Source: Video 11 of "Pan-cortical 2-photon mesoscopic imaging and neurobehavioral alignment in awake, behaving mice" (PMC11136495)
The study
The authors develop headposts, cranial windows and methods for imaging neurons across large areas of cortex with a 2-photon mesoscope in awake, head-fixed mice on a running wheel, and relate activity to movement and arousal.

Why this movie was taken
It is a control for image motion. The mouse is Thy1-RGECO x PV-Cre x Ai32. Two channels are recorded simultaneously: (a, top left) EYFP-ChR2, PMT1, an activity-independent label; (c, bottom left) Thy1-RGECO, PMT2, a red calcium indicator (the caption also calls it RCaMP). Dashed circles mark ROIs; their mean raw pixel intensities are plotted at right: (b) ROI 1 cell and ROI 2 neuropil from a; (d) ROI 1 cell, ROI 2 neuropil and ROI 3 blood vessel from c. Blue arrow: an example of blanking, when the detector is shuttered during 473 nm optogenetic stimulation. Red arrows: an example of walking/movement. Excitation 108 mW at 1040 nm, 3 µm/pixel, 6.34 Hz, about 5x playback, not motion-corrected. Scale bars 500 µm; trace bars 15 s and 5000 counts. Mount type and cortical area are not stated.

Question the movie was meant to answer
How does fluorescence in each channel and ROI type behave over time, including when the animal moves?

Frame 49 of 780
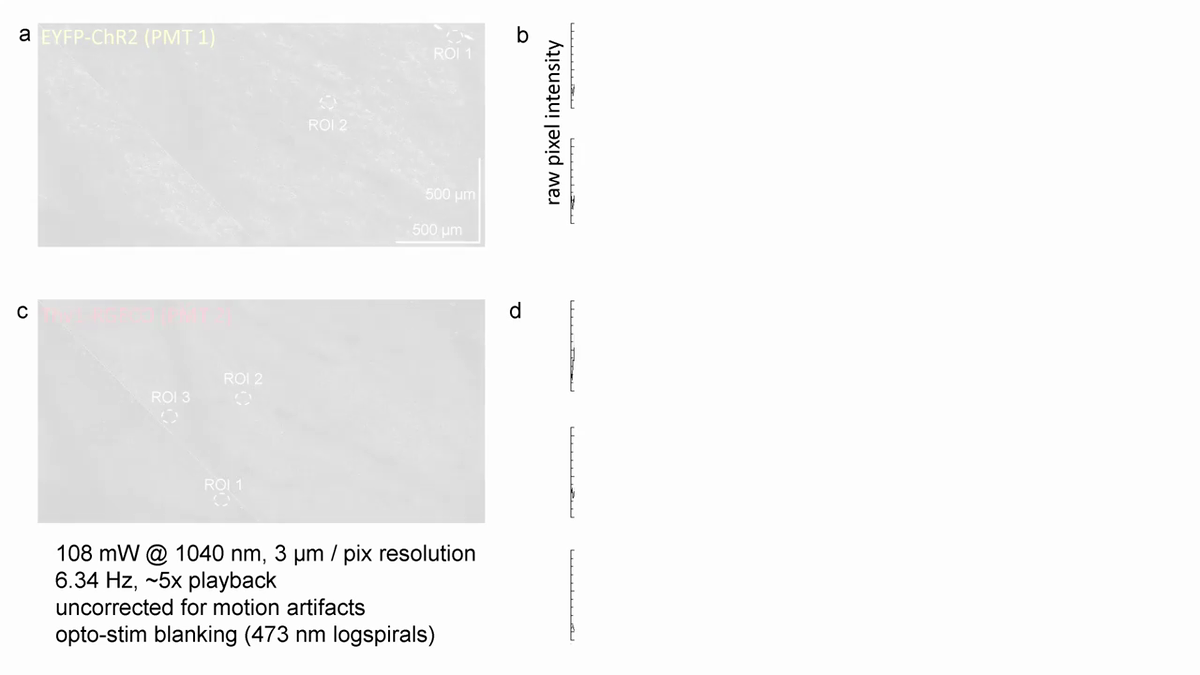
Two cortical populations are being filmed in an awake, head-fixed mouse. Parvalbumin interneurons carry EYFP-tagged ChR2, a membrane cation channel. When 473 nm light opens it, these cells depolarise and, as known from other work, release GABA mainly around the somata of pyramidal neurons. Thy1 drives RGECO mostly in pyramidal cells (as in other Thy1 red-indicator lines, PMC6181368), where spikes admit calcium and brighten the indicator. EYFP does not follow activity, so a change shared by both channels would suggest tissue displacement, whereas an RGECO-only rise would favour calcium, though different ROI positions and depths of signal weaken that test. Vessels lack indicator and absorb light, making ROI 3 a check on motion and blood-volume effects. Walking complicates matters because it shifts the brain and also raises arousal and cortical firing.

The tissue cannot be read yet: both images are only fading in, so the faint diagonal bands crossing them are not evidence of vessels or of labelled processes. The traces have barely begun, and neither activity nor behavioural state is visible.

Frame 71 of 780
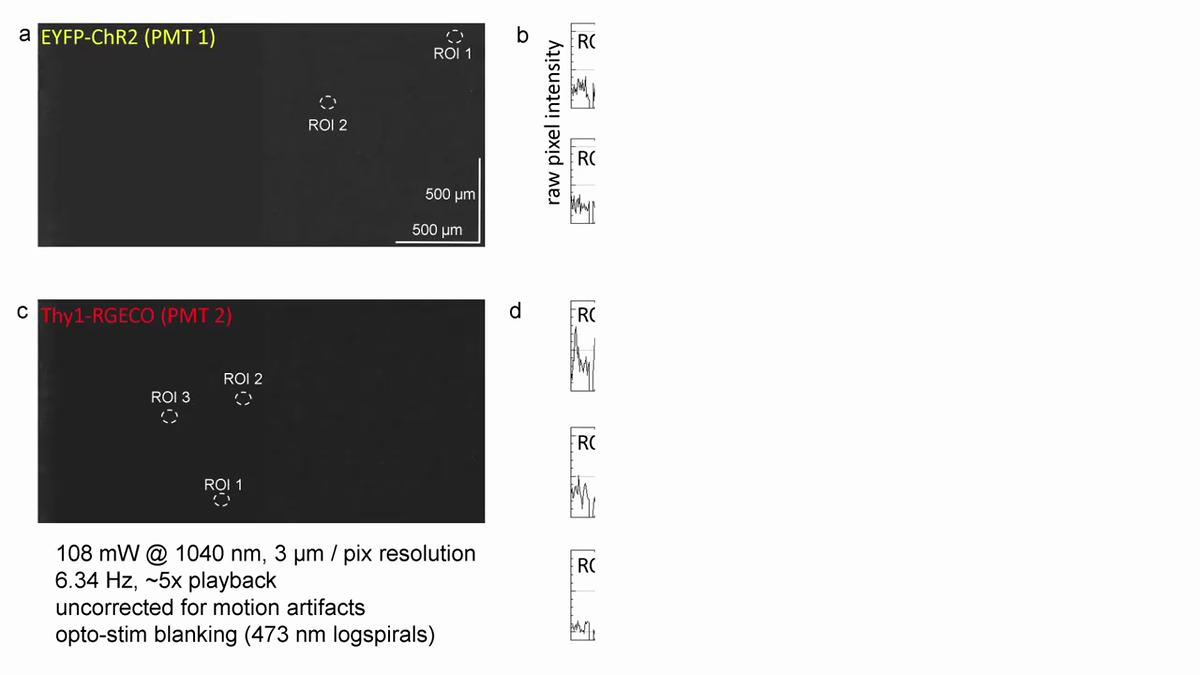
The cortex has probably just entered a 473 nm stimulation period: both channels go dark together and the traces plunge toward their floor, matching detector blanking rather than a loss of EYFP or calcium. The light should be depolarising ChR2-bearing parvalbumin cells and, through GABA, restraining pyramidal cells, but the closed shutter hides any such response. The light is described as log-spirals, so it may sweep only restricted patches, and nothing shows whether the measured cell lies near one.

Just before this, the tissue came clearly into view. EYFP marks a dense, granular mesh of interneuron somata and processes, and RGECO a finer, more even neuropil; both are interrupted by the same broad, branching shadows, where blood in surface vessels probably absorbs light.

The RGECO cell trace rose sharply and decayed before blanking, while its neuropil fluctuated less, the vessel stayed low and EYFP showed no comparable peak. That favours a calcium transient from a spike burst, though local movement at that cell remains possible.

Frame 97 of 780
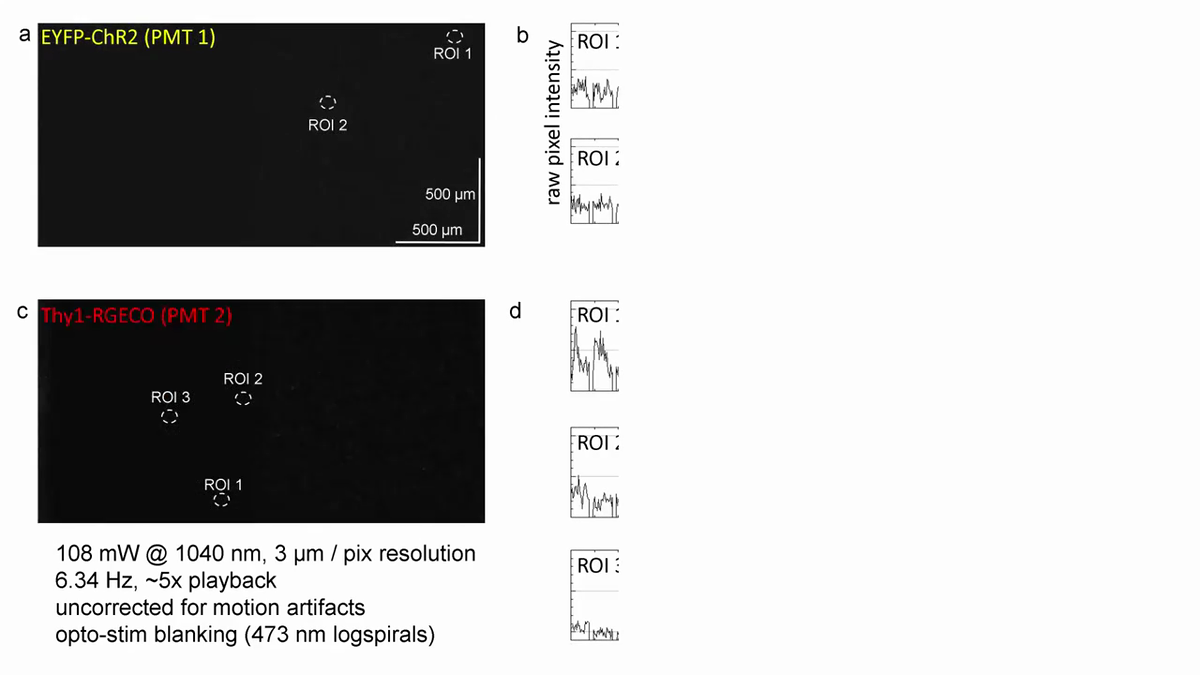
Between two light periods, the cortex appears to resume ordinary activity. The RGECO cell climbs soon after the first blanking to roughly its earlier peak, then falls over a few seconds in an uneven, multi-peaked way before the detector is shuttered again. Its neuropil fluctuates only modestly, the vessel stays low and nearly flat, and EYFP varies without a matching large peak. The branching vessel shadows also hold their positions, which argues against large lateral displacement and strengthens the calcium interpretation, although small axial movement could still affect one cell.

The timing would fit rebound firing as parvalbumin-cell inhibition lifts. However, this cell made a similar rise before the first blanking, so spontaneous or arousal-related spiking is equally plausible. Both channels recover their texture between blankings, confirming that the first darkness was not a loss of label. Now both are dark again, so any direct suppression by the interneurons remains hidden.

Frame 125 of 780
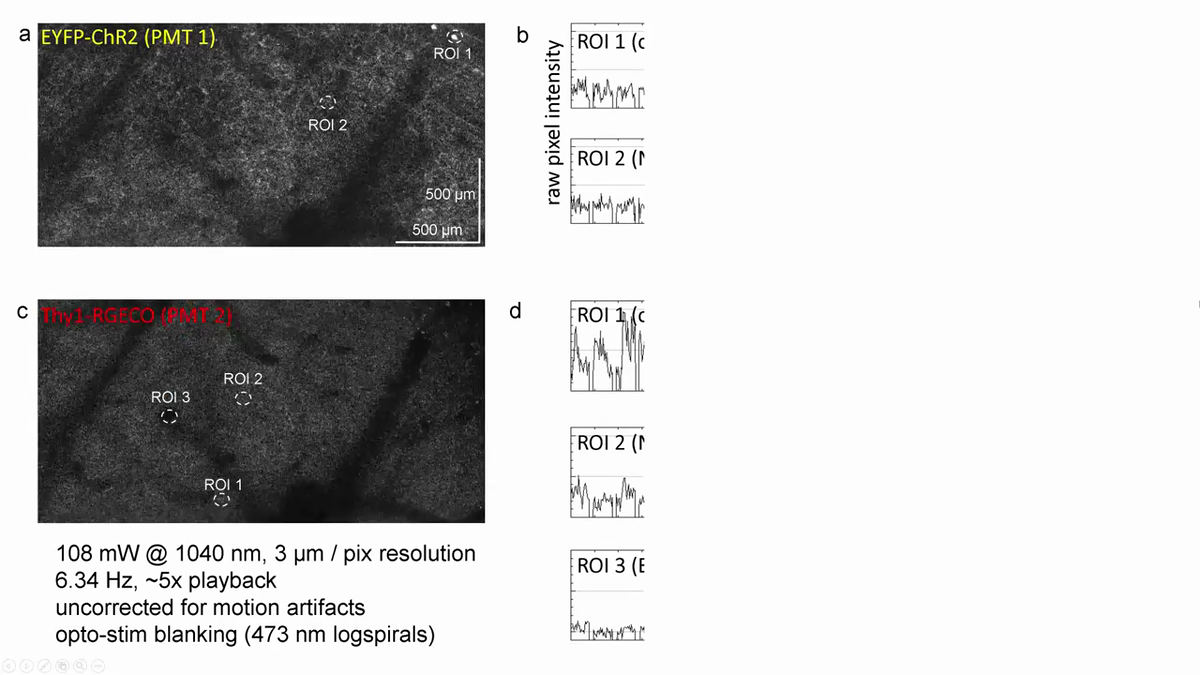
The RGECO cell probably fires a stronger burst between the second and third light periods: its trace starts low once the detector reopens, then climbs steeply to its highest level so far before blanking cuts it off. The pyramidal network joins in. The cell's neuropil also rises, by much less, to about its earlier maximum, and RGECO brightens by about 5% across the whole field while EYFP stays constant. Neuropil pools calcium signals from many dendrites and axons, so this is probably a broad rise in activity, perhaps with arousal, and not only blurred light from this one cell.

Because EYFP does not brighten and the vessel shadows hold position, neither stronger excitation nor bulk tissue movement explains the rise; a small axial shift at this cell is not excluded. A second rise after blanking keeps rebound from parvalbumin-cell inhibition possible, but unequal peaks and the rise before any blanking still allow spontaneous firing. Both labels have now recovered from the third blanking. Nothing yet identifies walking.

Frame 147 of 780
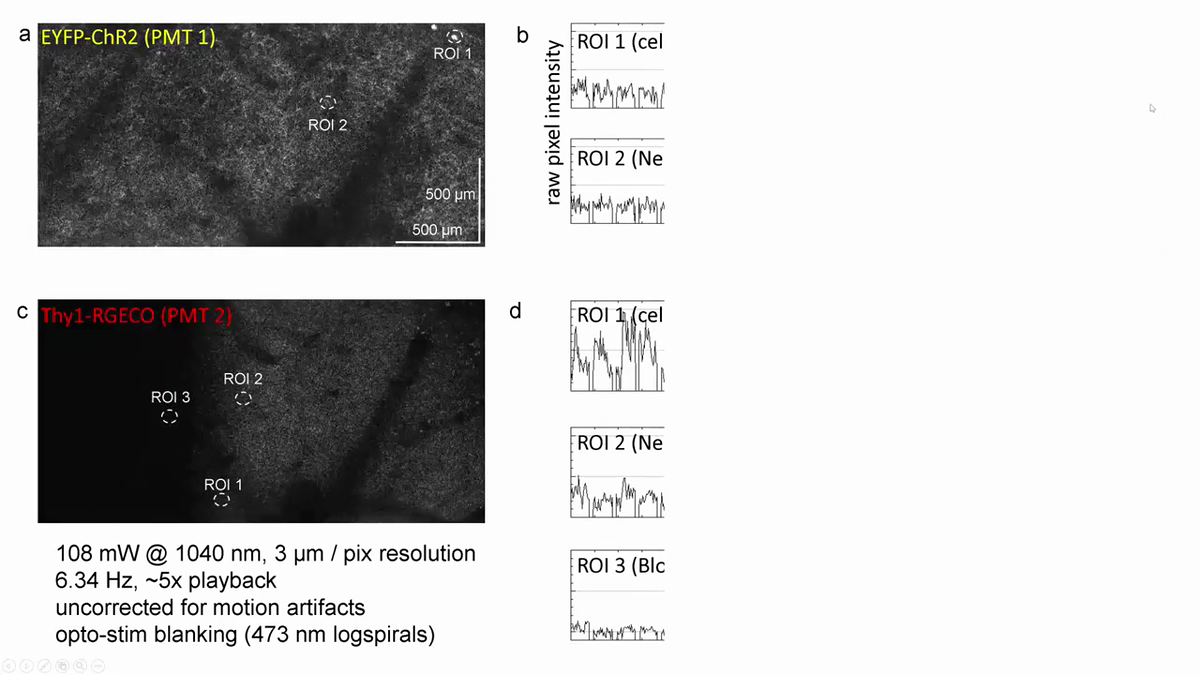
The RGECO cell seems to settle after its strongest burst. Following the third blanking it starts around its earlier peaks, dips, makes one more high peak about a second later, then declines unevenly over some two seconds before the fourth light period. Its neuropil and the RGECO field are back in their usual range, so the wider rise in activity has probably passed. EYFP shows no matching decline and the vessel shadows stay in place in both channels, so calcium clearance and reduced firing fit better than lateral movement. This response does not suit a fixed rebound from parvalbumin-cell inhibition, though rebound could vary with arousal.

The fourth stimulation should again drive the interneurons. The brief bright strip in EYFP is probably 473 nm light, or the EYFP it excites, reaching the detector at a shutter edge, not interneuron activity. Both labels then go fully dark, and RGECO returns over the neuropil ROI while the vessel ROI is still dark, so at such edges a drop in one ROI does not mean local inhibition or a blood-volume change. No walking is evident.

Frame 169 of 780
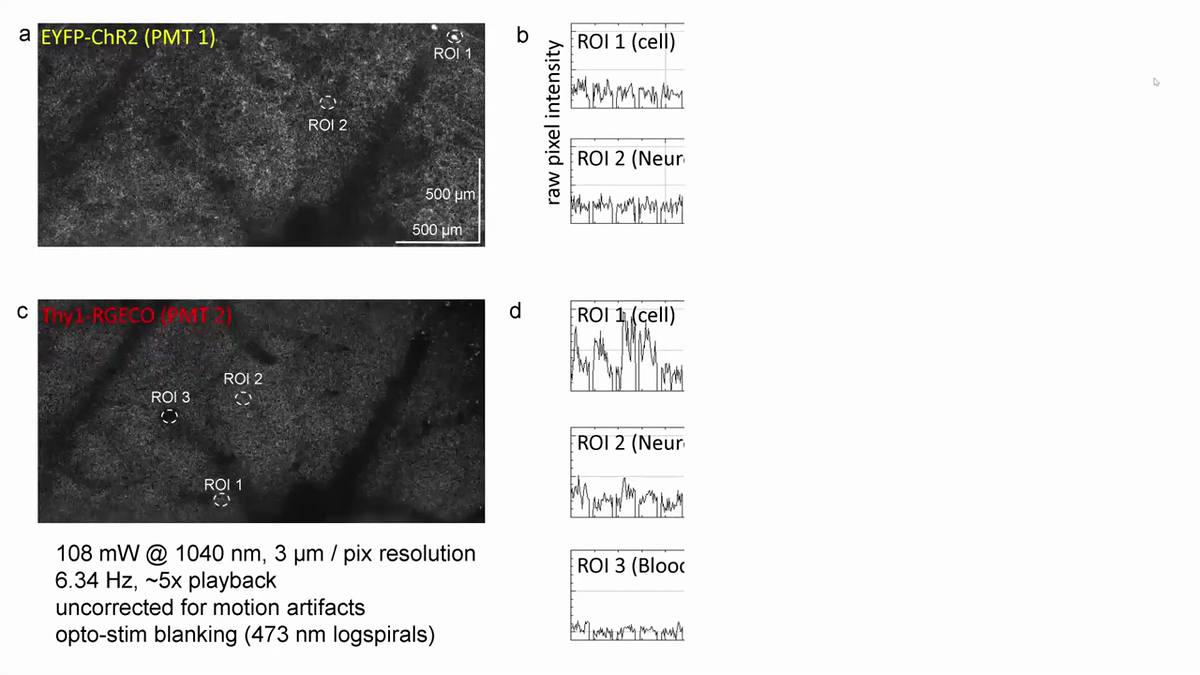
The RGECO cell has gone quiet. After the fourth light period its trace resumes near its lowest unblanked level and makes only small fluctuations, with no climb like those that followed the first two stimulations. Its neuropil also stays low and modest. The cell and its local network are therefore probably firing little, leaving RGECO mostly calcium-free.

If release from parvalbumin-cell inhibition reliably triggered rebound spiking, a burst should have followed here too, so this further weakens a fixed rebound. Spontaneous or arousal-linked bursts that happened to fall between light periods fit better. Inhibition outlasting the light could also keep the cell quiet, but its low signal alone cannot show that.

EYFP keeps its usual level and the vessel shadows stay in place, so the quiet spell is unlikely to reflect lateral drift or lost excitation. ROI 3 sits on a compact dark spot, probably a vessel seen end-on as it dives into cortex, and its trace remains low and steady. No walking is evident.

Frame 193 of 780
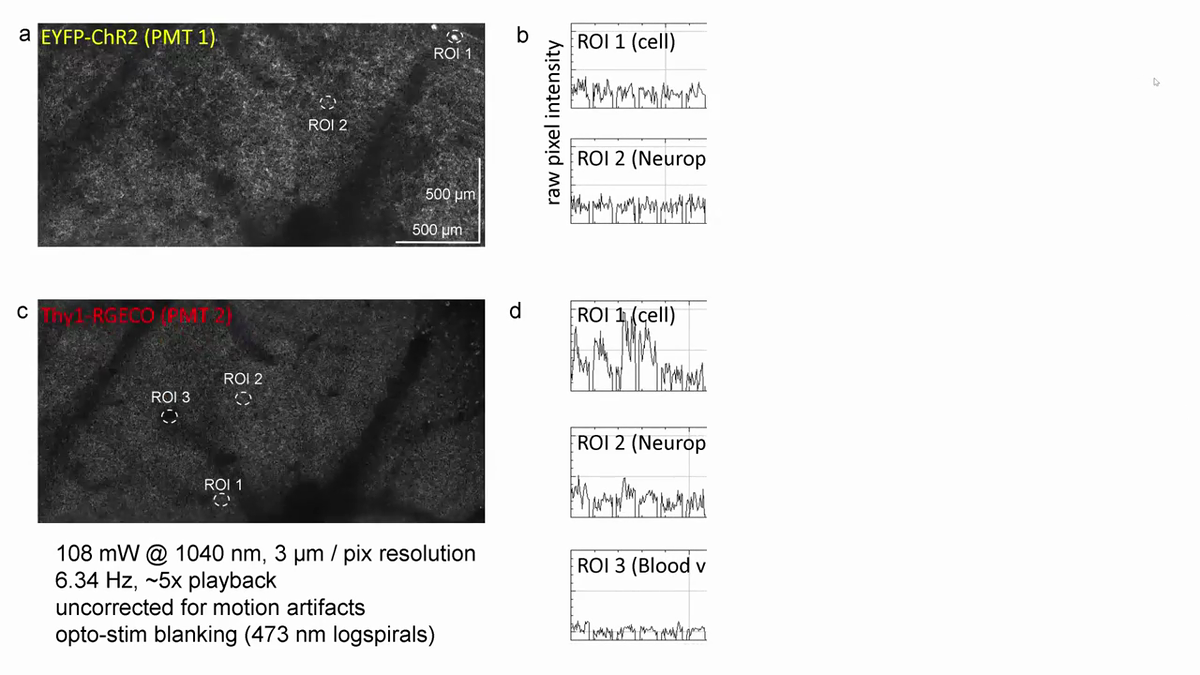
The RGECO cell stays quiet through a fifth light period. Once the detector reopens, its trace returns to the same low range and only flickers, far below its earlier bursts, while its neuropil remains low without a broader rise. Two successive light periods have now passed with no visible burst afterward, so release from parvalbumin-cell inhibition is not enough by itself to make this cell fire strongly. Probably the cell's ongoing drive, perhaps set by arousal, has fallen. Inhibition building up over repeated stimulation could look similar, and the movie has no unstimulated comparison to separate the two.

During that light period both labels went wholly dark, and EYFP had returned over almost the whole field while RGECO was still dark. RGECO soon recovered its earlier texture, so this was detector blanking rather than calcium loss. EYFP and vessel traces otherwise keep their usual levels and the vessel shadows hold position, giving no sign of large lateral movement or walking.

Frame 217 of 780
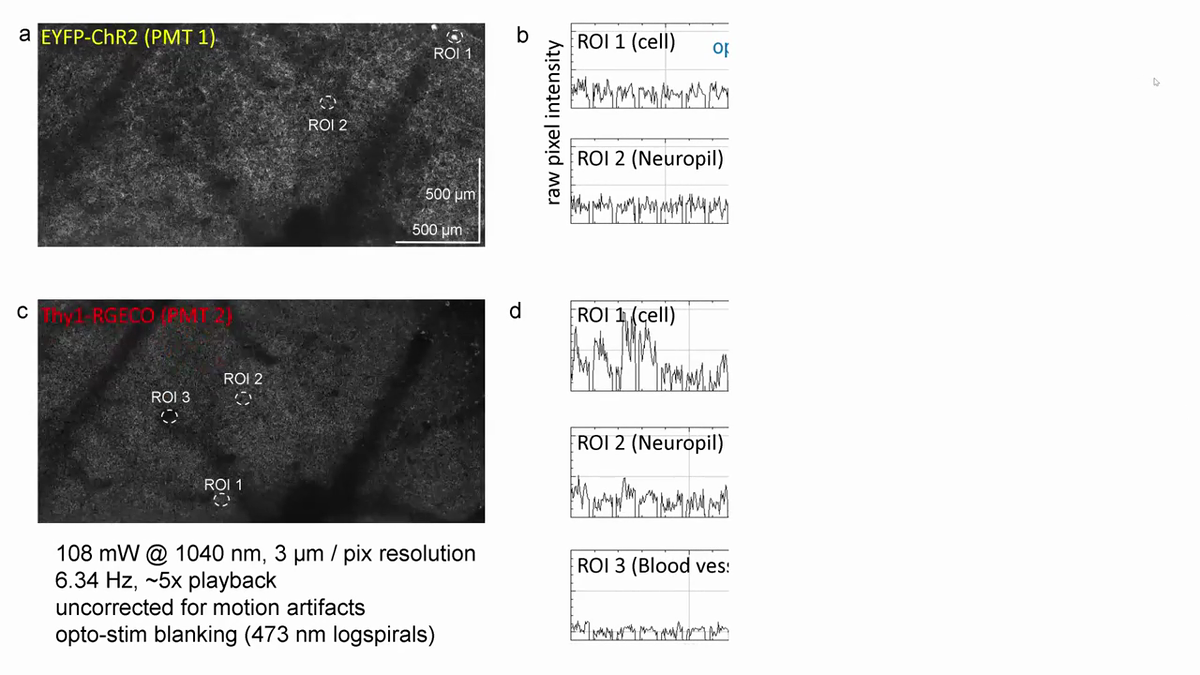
The RGECO cell is probably becoming active again. After the sixth light period its trace leaves the low range of the last two intervals and climbs unevenly to an intermediate level, well below its strongest burst. Its neuropil stays within its usual modest fluctuations, so this looks like a modest rise in the cell's own firing rather than a broad increase in network activity.

The recovery weakens my suggestion that inhibition accumulates over repeated stimulation, since another light period should then have kept the cell quiet. It also argues against lasting loss of indicator signal. Ongoing drive that waxes and wanes, perhaps with arousal, fits better, though a variable rebound from parvalbumin-cell inhibition remains possible.

During the light period both channels went fully dark; as the detector reopened partway through a scan, the side of the field holding the vessel ROI was the last to return in both, as blanking predicts. EYFP and vessel traces show no matching rise and the vessel shadows hold position, so large lateral movement is unlikely. No walking is evident.

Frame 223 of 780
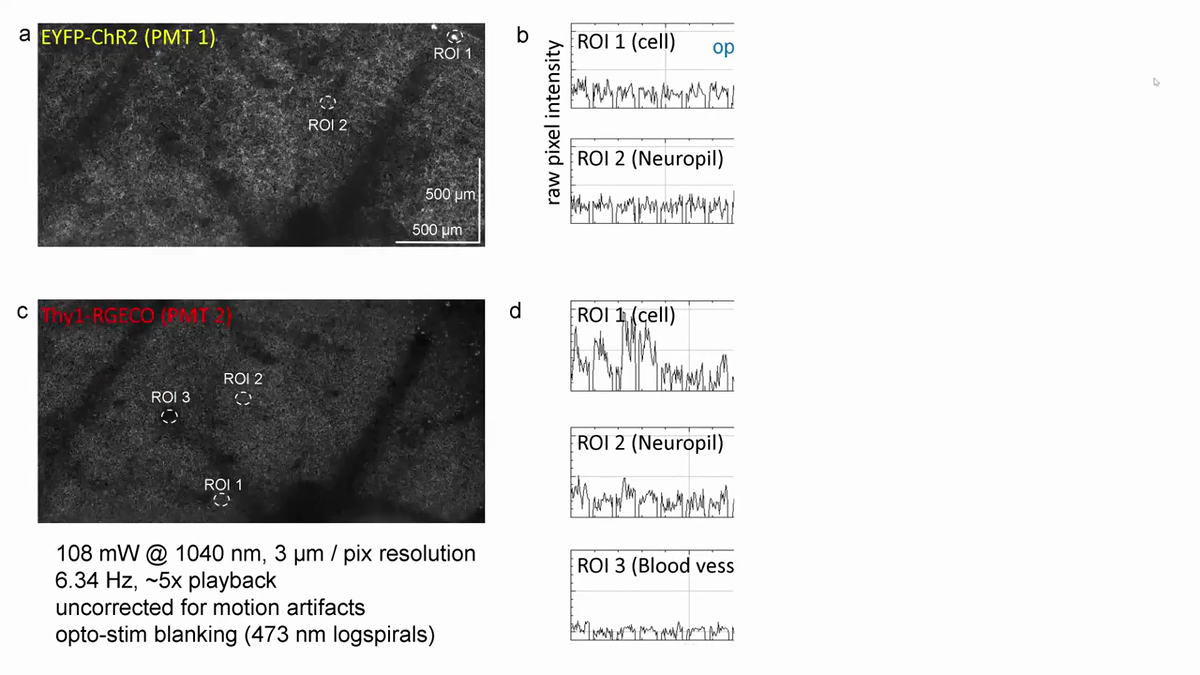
The parvalbumin interneurons have probably just received a seventh light pulse: both channels went dark and then recovered, ending the RGECO cell's moderate active spell before its natural decline could be seen. RGECO disappeared first over the neuropil and cell ROIs and everything beyond them, while the tissue on the far side of the end-on vessel was still visible; as signal returned, that vessel's side was the last dark part. This fits a shutter closing and reopening partway through successive scans, not a wave of inhibition crossing cortex.

The darkness lasted only about half a second. In other Thy1 mice with a red indicator of this family, responses fall by half in about 0.1 to 0.2 s (PMC6181368). If this line behaves alike, most calcium signal from earlier spikes would fade behind the shutter, so the light just after reopening should mainly reflect recent firing. Too little trace has accumulated to tell suppression from rebound. The vessel shadows return in place and EYFP regains its usual texture, giving no sign of lasting displacement or walking.

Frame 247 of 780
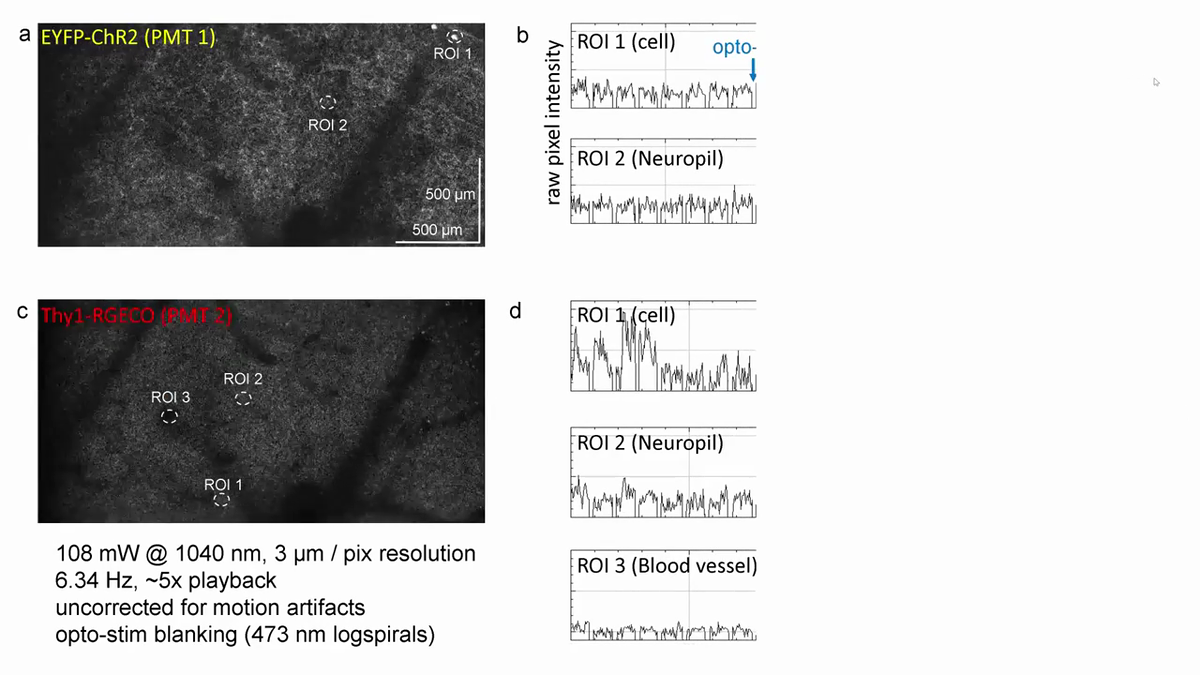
The RGECO cell stays intermittently active between two light periods, probably firing in short, modest bursts. Its trace makes a few brief peaks at an intermediate level with drops between them, well short of its early maximum. Its neuropil keeps to its usual range, so there is no sign of a broad network rise. Activity after the previous pulse was therefore neither abolished nor strongly boosted, in keeping with drive that varies on its own, though a weak rebound remains possible.

EYFP neuropil shows one sharp, short spike just after the detector reopens. EYFP does not report calcium, so this is noise, stray stimulation light or a slight tissue shift. It comes about half a second before the RGECO cell's first peak, when that cell is still low, so it does not explain the peak. The EYFP cell and the vessel show no clear match, and the vessel shadows hold position, so sustained movement is unlikely.

The blue arrow now marks the latest drop as optogenetic blanking, supporting that reading of the earlier ones.

